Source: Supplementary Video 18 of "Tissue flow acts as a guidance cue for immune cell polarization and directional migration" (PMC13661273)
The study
The authors culture tissue from Xenopus laevis embryos to ask how embryonic myeloid (EM) cells, the first immune cells of the embryo, find their way through unwounded tissue. The tissue, the anterior ventral blood island (aVBI), is cut out at about stage 18 and contains ectoderm and mesoderm; the mesoderm at the centre of the explant gives rise to the EM cells.

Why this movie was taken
It belongs to the tests of whether fibronectin matrix is involved. AlexaFluor 555-labelled anti-Xenopus fibronectin antibody was injected into the aVBI mesoderm before dissection, and the explant was plated on a fibronectin-coated dish. Antibody signal is black on a light background; EM cells, labelled with injected fluorescent dextran, are red. The authors note that non-specific or internalized antibody can also give signal. One panel, confocal, 20x water lens; printed clock 0 to 720 min over 145 frames (about 5 min apart). Scale bar 100 µm.

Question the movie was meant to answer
Where in the explant is fibronectin found over time, in what form, and how do the EM cells relate to it?

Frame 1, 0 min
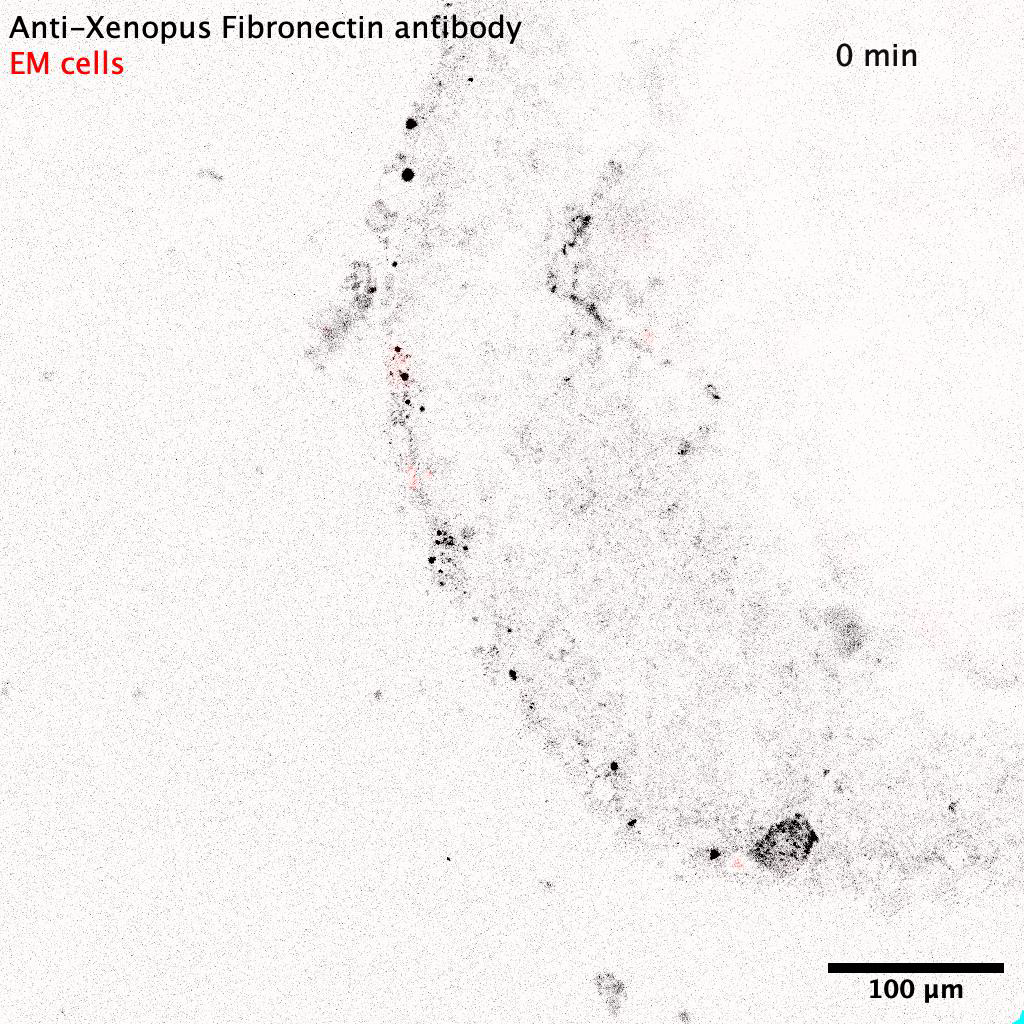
The explant pairs an ectodermal sheet with the ventral mesoderm that produces the EM cells, and the movie asks whether the cells have a fibronectin matrix to move along. In Xenopus embryos, cells secrete soluble fibronectin dimers, and integrin α5β1, pulled by the actomyosin cortex, stretches them into fibrils, notably where ectoderm meets mesoderm. The injected antibody should mark this endogenous protein as it is assembled. The fibronectin coating on the dish gives no obvious continuous signal, so what appears later probably comes from the tissue.

At the start, the explant has a smooth, curved margin and has probably only begun to attach. It shows no fibrillar network in this plane: the antibody sits mostly in compact puncta strung along the margin, with a short, broken, angular line further inside that could be matrix at a tissue boundary or antibody trapped between cells. The round puncta, and one densely speckled cell-sized body at the margin, look more like aggregated or internalized antibody than assembled matrix. Dextran-labelled EM cells are barely detectable, as a few faint patches mainly near the margin. One patch overlaps puncta, which could mean uptake or simple proximity. Most of the EM population is probably still deeper in the mesoderm, outside this optical section.

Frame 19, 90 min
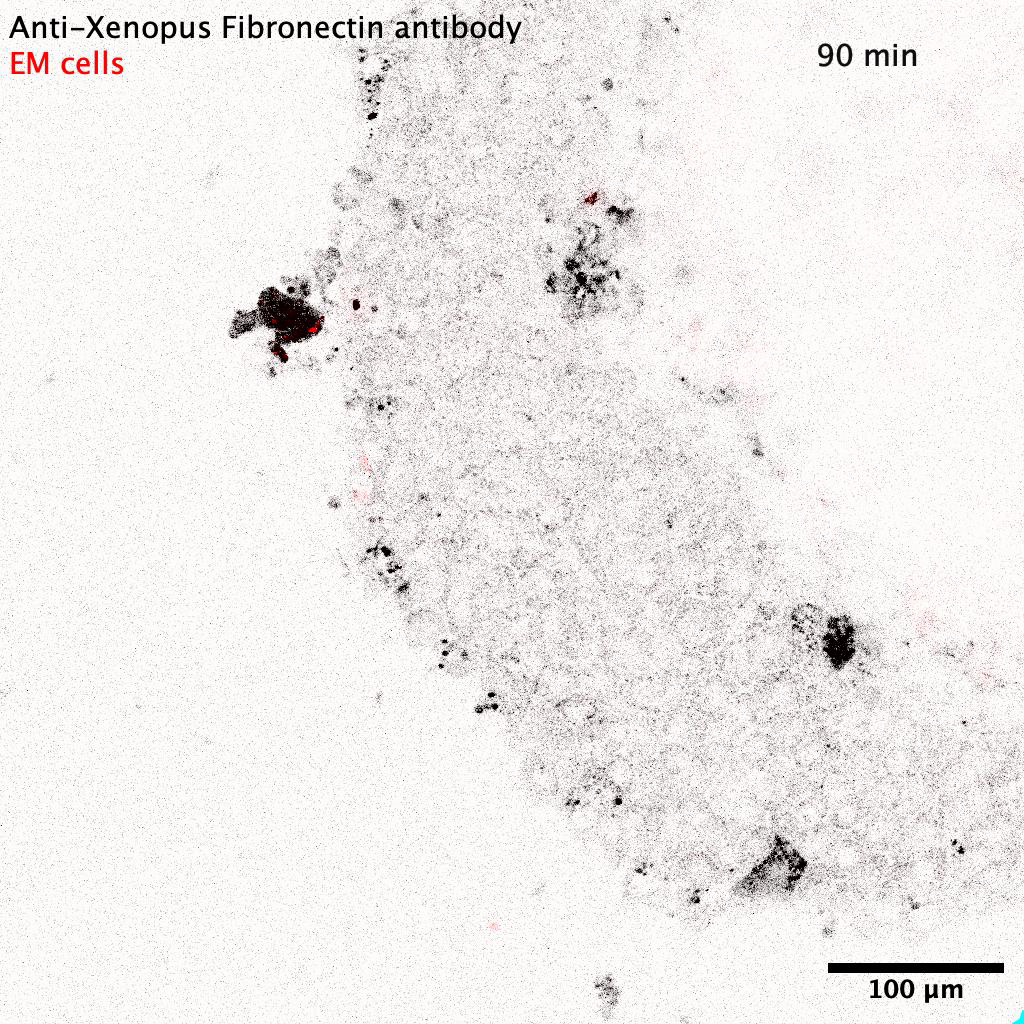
The explant is attaching and spreading over the coated dish, but its cells have not yet built a visible fibronectin network. The margin advances steadily by roughly 25–35 µm in 90 minutes, probably as integrins grip the coating and peripheral cells pull outward. The weak, grainy signal now fills a broad band behind the margin and faintly outlines cells. Flattening has probably brought more of the sheet into this plane, so this need not mean new fibronectin.

The broken line deeper in the tissue rearranges into a cluster of clumps and short, linked threads. This could be early matrix being pulled together by cells, or trapped antibody carried along as they move.

Just outside the margin, an antibody-rich body becomes dense between 15 and 30 minutes and persists, carrying some dextran. It may be mesodermal cells or debris settling into focus; the overlap does not show an EM cell following matrix. Otherwise EM cells remain sparse, with no clear invasion yet.

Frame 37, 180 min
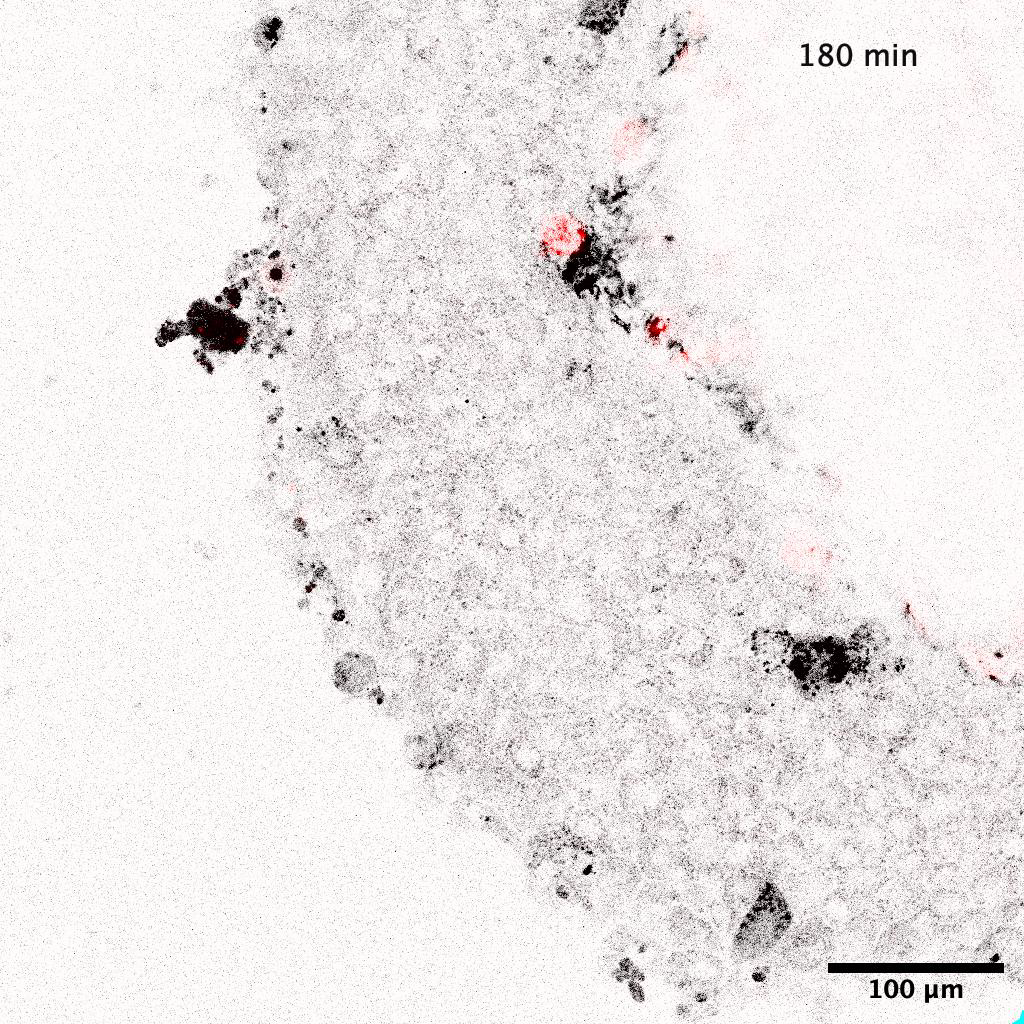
EM cells are emerging at the inner boundary of the spreading sheet, the same place where fibronectin signal is concentrating. The deep cluster becomes denser by 120–135 minutes and resolves into short, linked strands, and from about 150 minutes a broken line of signal follows the boundary on either side of it. This favours cells pulling fibronectin into matrix at a probable ectoderm–mesoderm interface, though flattening may also bring existing deposits into focus. The second dense cluster widens but stays granular, so it could be internalized or trapped antibody.

One EM cell appears beside the cluster as a pale dextran body crossed by short, intensely coloured strands, which are probably fibronectin overlying the cell, because antibody over dextran takes on its colour in this overlay. It shifts to the cluster's outer flank and is rounded by 180 minutes. It touches the deposit, but guidance, uptake and shared origin remain possible. Fainter EM cells line the same boundary.

The outer margin advances faster, roughly 45–65 µm. The intervening sheet still shows only grainy signal and puncta, so its cells spread without a visible fibrillar network.

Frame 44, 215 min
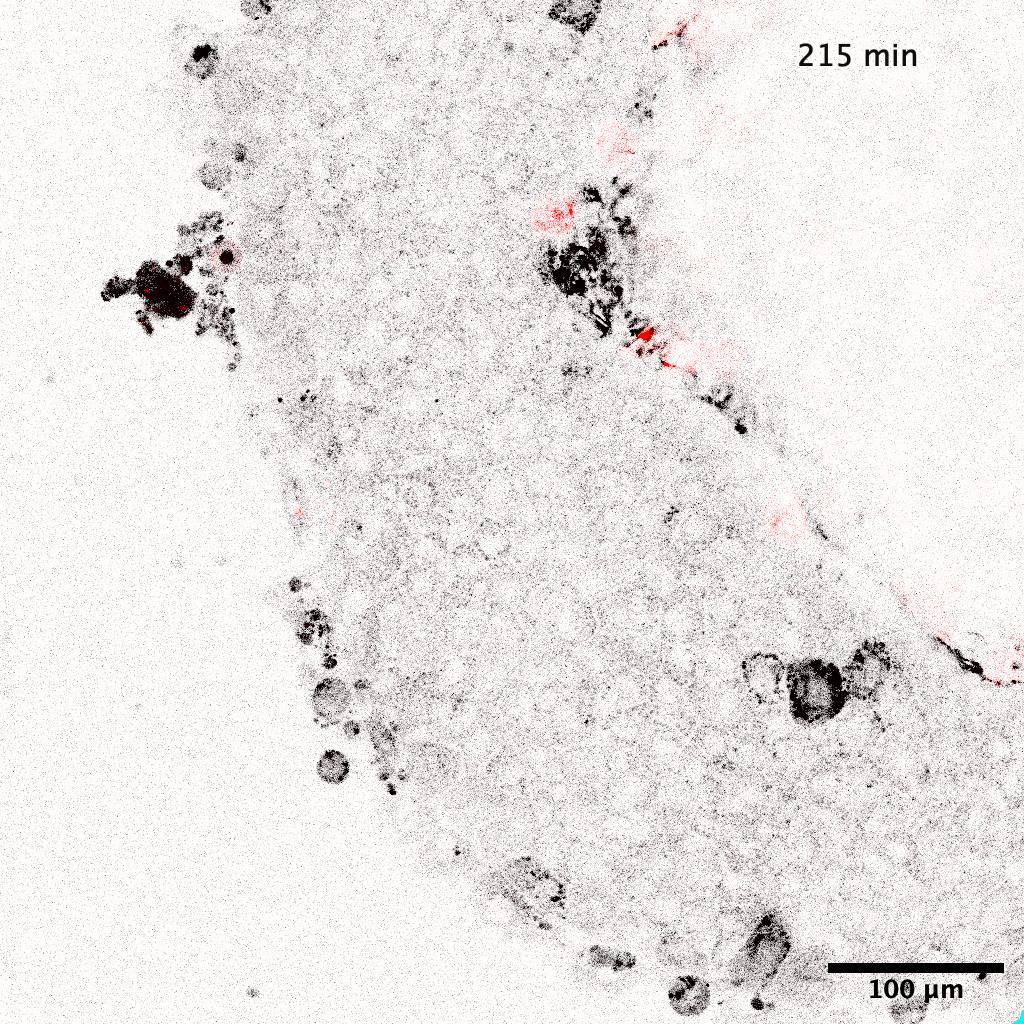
Cells at the inner boundary are now organizing fibronectin into more linear deposits, while the spreading sheet still shows only grain and puncta. The deep cluster opens into coarse linked strands with a few short, roughly parallel threads at its lower end. Farther along the boundary, scattered signal joins into a thin line, clearest from about 205 minutes. Probably integrins under tissue tension are drawing fibronectin into matrix there, though a boundary tilting into focus could look similar.

The EM cell beside the cluster shifts by only about 10–15 µm and loses contact with its dense core, so it is not visibly tracking along the strands. Other dextran-bright cells stay aligned with the boundary.

The second dense cluster resolves into three ring-like, granular cell outlines, strengthening the case for surface-bound or internalized antibody rather than fibrils. The outer margin advances unevenly, by about 10–35 µm, carrying its antibody-laden body outward, and round, probably shed, cells collect beside it.

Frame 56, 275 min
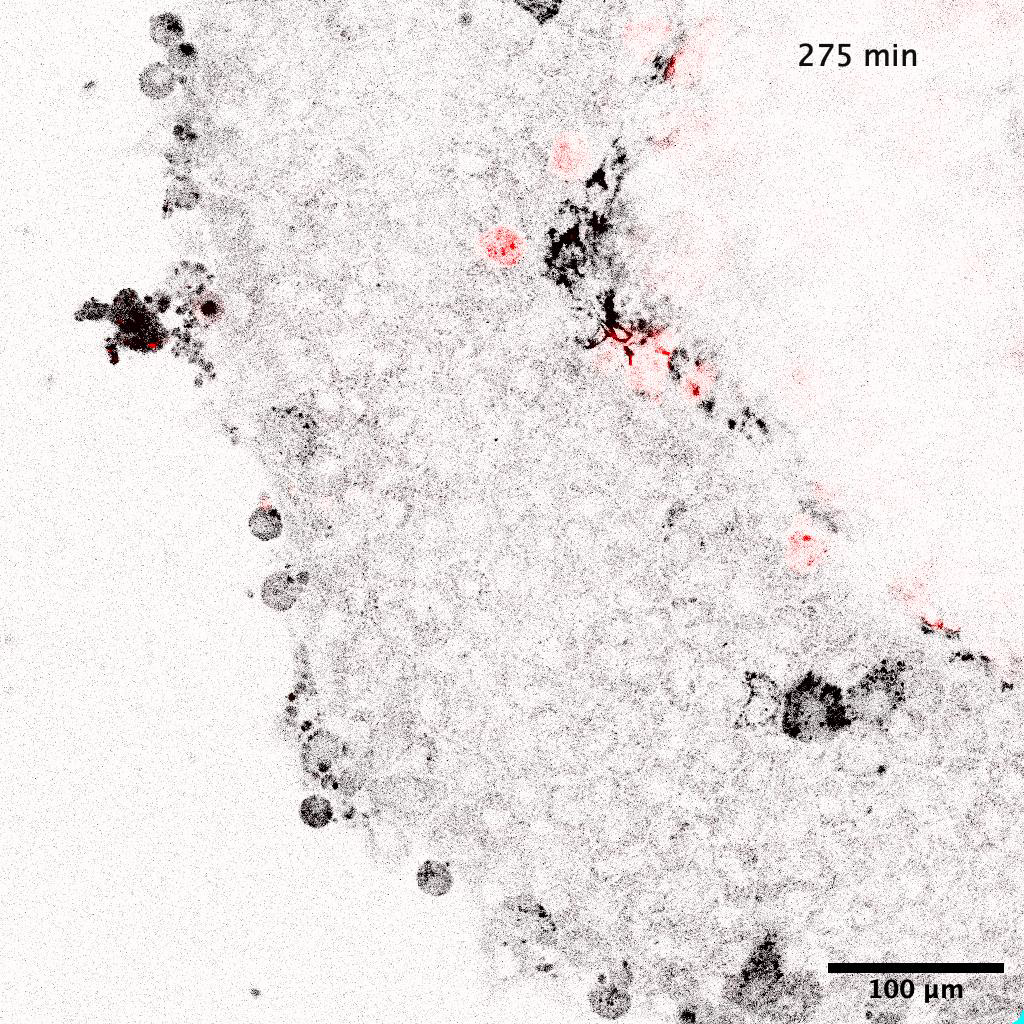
EM cells are now entering the spreading sheet, and the clearest one does so without visible fibronectin fibrils ahead of it. Until about 245 minutes this cell hugs the outer flank of the deep deposit; by 255 minutes it extends toward the explant margin, then rounds up, ending 30–40 µm from its 215-minute position and clear of the matrix. A fainter neighbour shifts about 25–30 µm the same way. Around them the antibody gives only grain, so they probably crawl on cell surfaces or on matrix too fine to detect.

At the deposit's lower end, other EM cells accumulate and now lie on its outer side as pale dextran bodies crossed by fibronectin strands, which take on the dextran colour where they overlie a cell. That contact could reflect adhesion, remodelling or uptake. The strands reorganize into coarser, drawn-out pieces, while the linear deposit farther along the boundary fragments after about 245 minutes. Matrix assembly there is therefore not steadily progressive, although part of the line may have left focus.

The outer margin advances a further 10–25 µm, more slowly than before.

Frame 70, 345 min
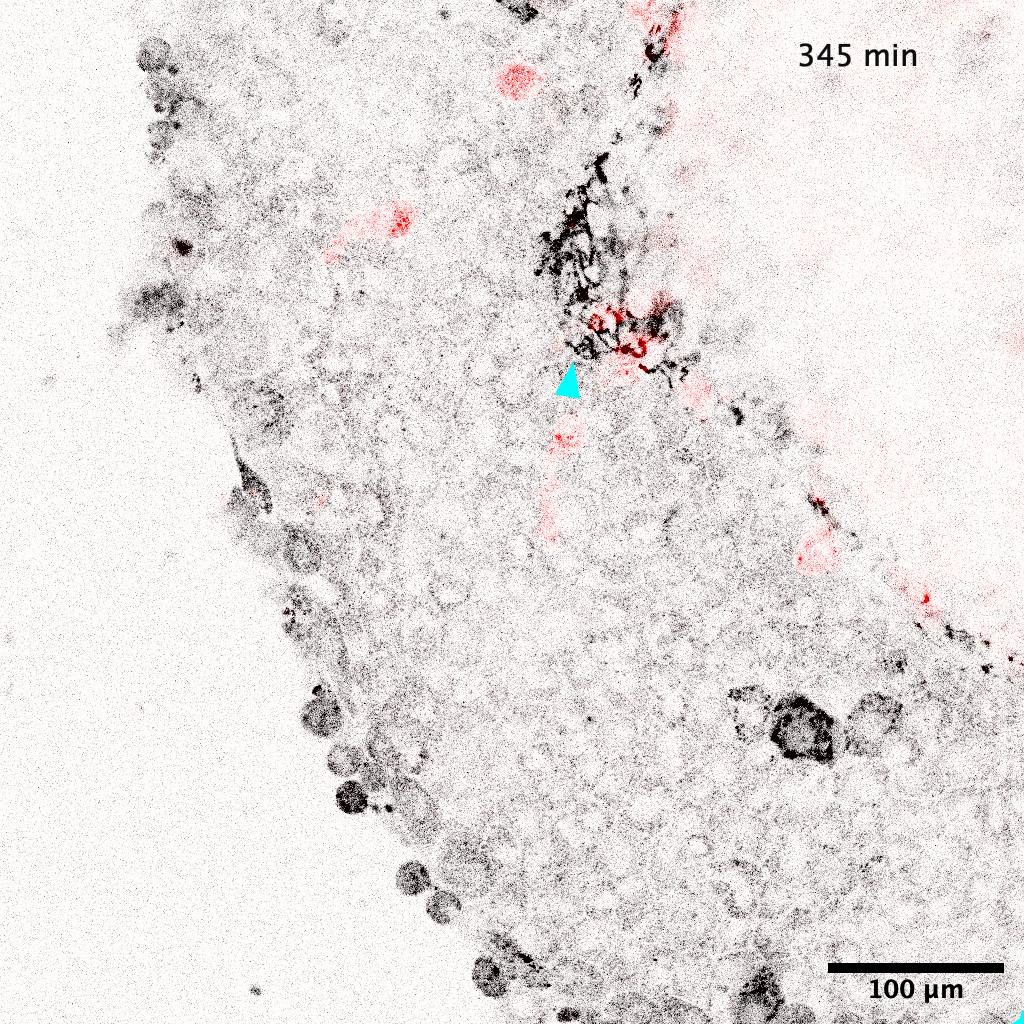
EM cells are now invading the sheet in earnest, moving away from the fibronectin mesh rather than along it. The leading cell travels about 60 µm toward the explant margin and, from about 320 minutes, extends a process roughly 45 µm long ahead of its body. Its neighbour moves about 50 µm on a different heading. A third cell leaves the deposit's lower end, its long process reaching into the sheet from about 285–290 minutes. All three cross territory with only grainy antibody signal, which weakens the idea that visible fibrils form their path, though very fine matrix could escape detection.

The deposit opens into a network of strands and loops, probably remodelled by cell traction, but does not spread outward with these cells. At its lower end fibronectin strands still lie across EM cells. The linear deposit stays fragmented.

The outer margin largely stalls and retreats slightly in places. A tapered marginal cell stretches along it by 320 minutes, then shortens, suggesting edge tension. The antibody-rich body dims and blurs, probably leaving focus.

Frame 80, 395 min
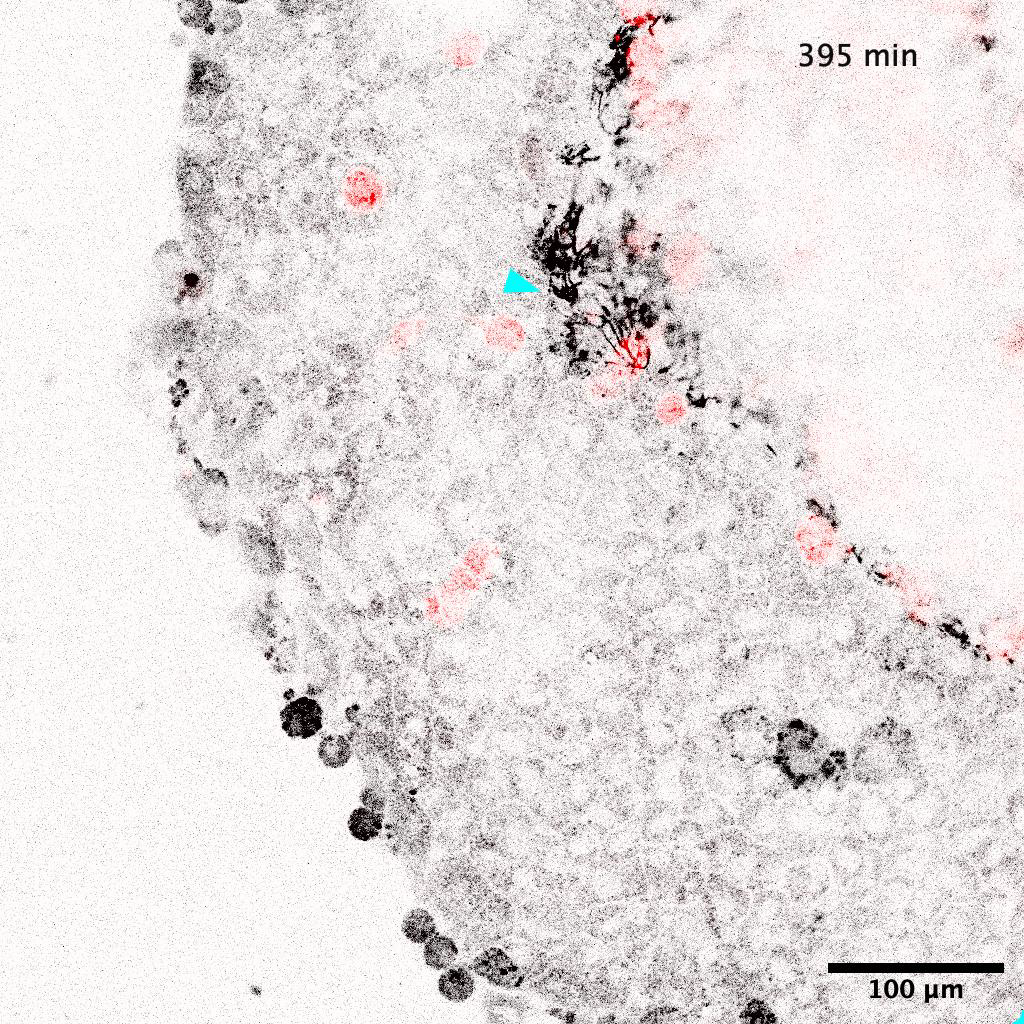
EM cells keep leaving the fibronectin deposit and dispersing through a sheet that still shows no fibrils along their paths. The cell that left the deposit's lower end covers about 95 µm, over half of it by 370 minutes. It bends its route, shortens until 385 minutes, then stretches again, consistent with extension followed by rear retraction. The former leader withdraws its long process by 355 minutes and rounds up, drifting only about 25 µm, so a process does not commit a cell to that path.

From about 360 minutes another EM cell, the arrowed one, pushes out of the deposit with a fibronectin strand draped over it. The strand moves outward with the cell by roughly 8 µm until 375–380 minutes and is back at the mesh by 385, while the cell carries on another 15 µm or so. This looks like a brief elastic tug as the cell pushes past attached matrix, which then lets go. Within the deposit, strands straighten into a fan converging on another EM cell, probably under traction, while looped threads appear along the boundary beyond it.

The outer margin straightens as protruding stretches retract and a hollow fills. A rounded marginal cell becomes antibody-dense by 380 minutes, suggesting uptake or membrane damage rather than matrix assembly.

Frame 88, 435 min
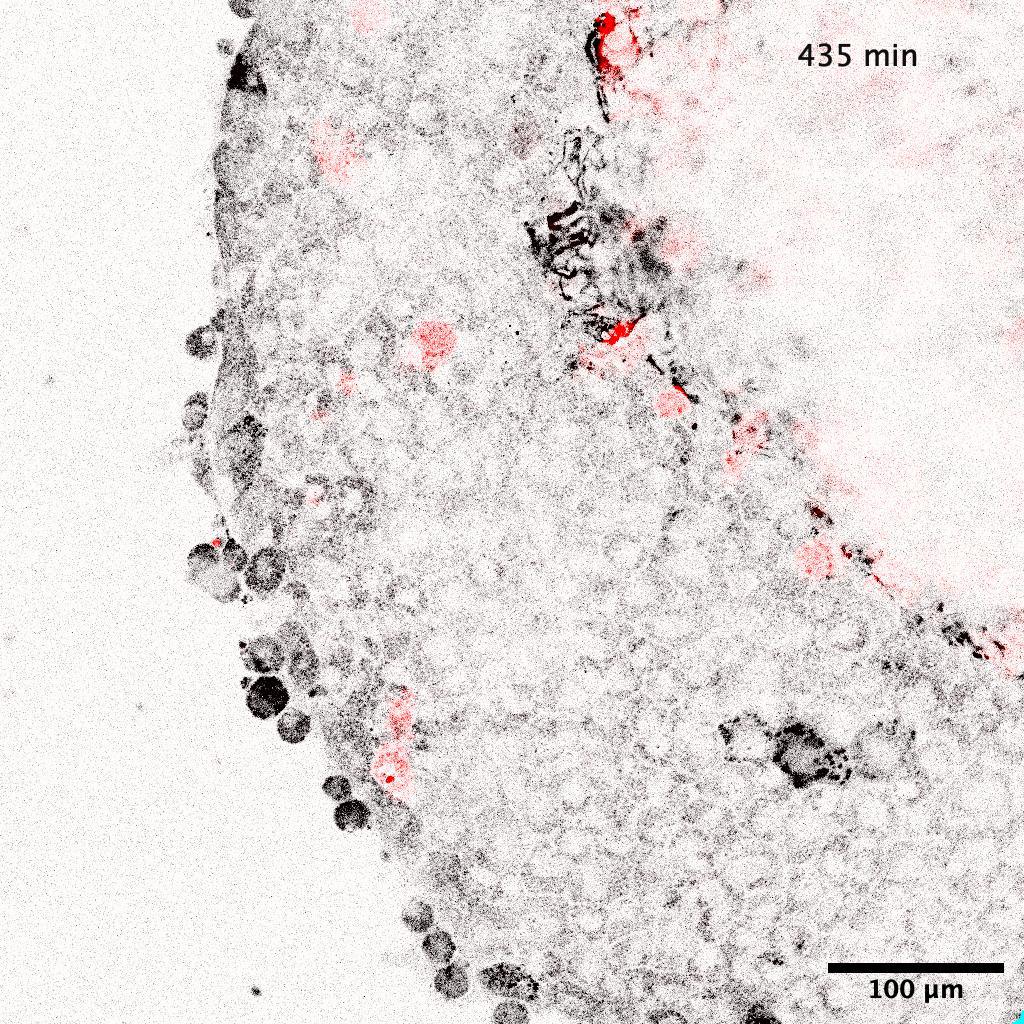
EM cells are now reaching the outer part of the sheet, and still no fibronectin fibrils appear along their routes. The cell that left the deposit's lower end earlier travels about 95 µm, alternately lengthening and shortening. It turns from heading outward to running nearly parallel with the margin, perhaps deflected by the edge. The cell that left the deposit most recently moves another 35–40 µm away, and an EM cell nearer the margin drifts about 25 µm. Their differing headings argue against a shared visible track.

The fibronectin deposit reorganizes in place. Its fan collapses into a compact junction beside the dextran-bright cell, while strands above it become coarse and ladder-like and scattered pieces open into loops. Cells are probably pulling on and rearranging existing matrix, though focus may contribute.

The upper outer margin retracts about 20 µm, mostly after 400 minutes, and rounded cells gather outside it. A marginal cell turns antibody-dense around 415–420 minutes, then rounds and pales by 430, behaving like a labelled detaching cell rather than newly assembled fibrils.

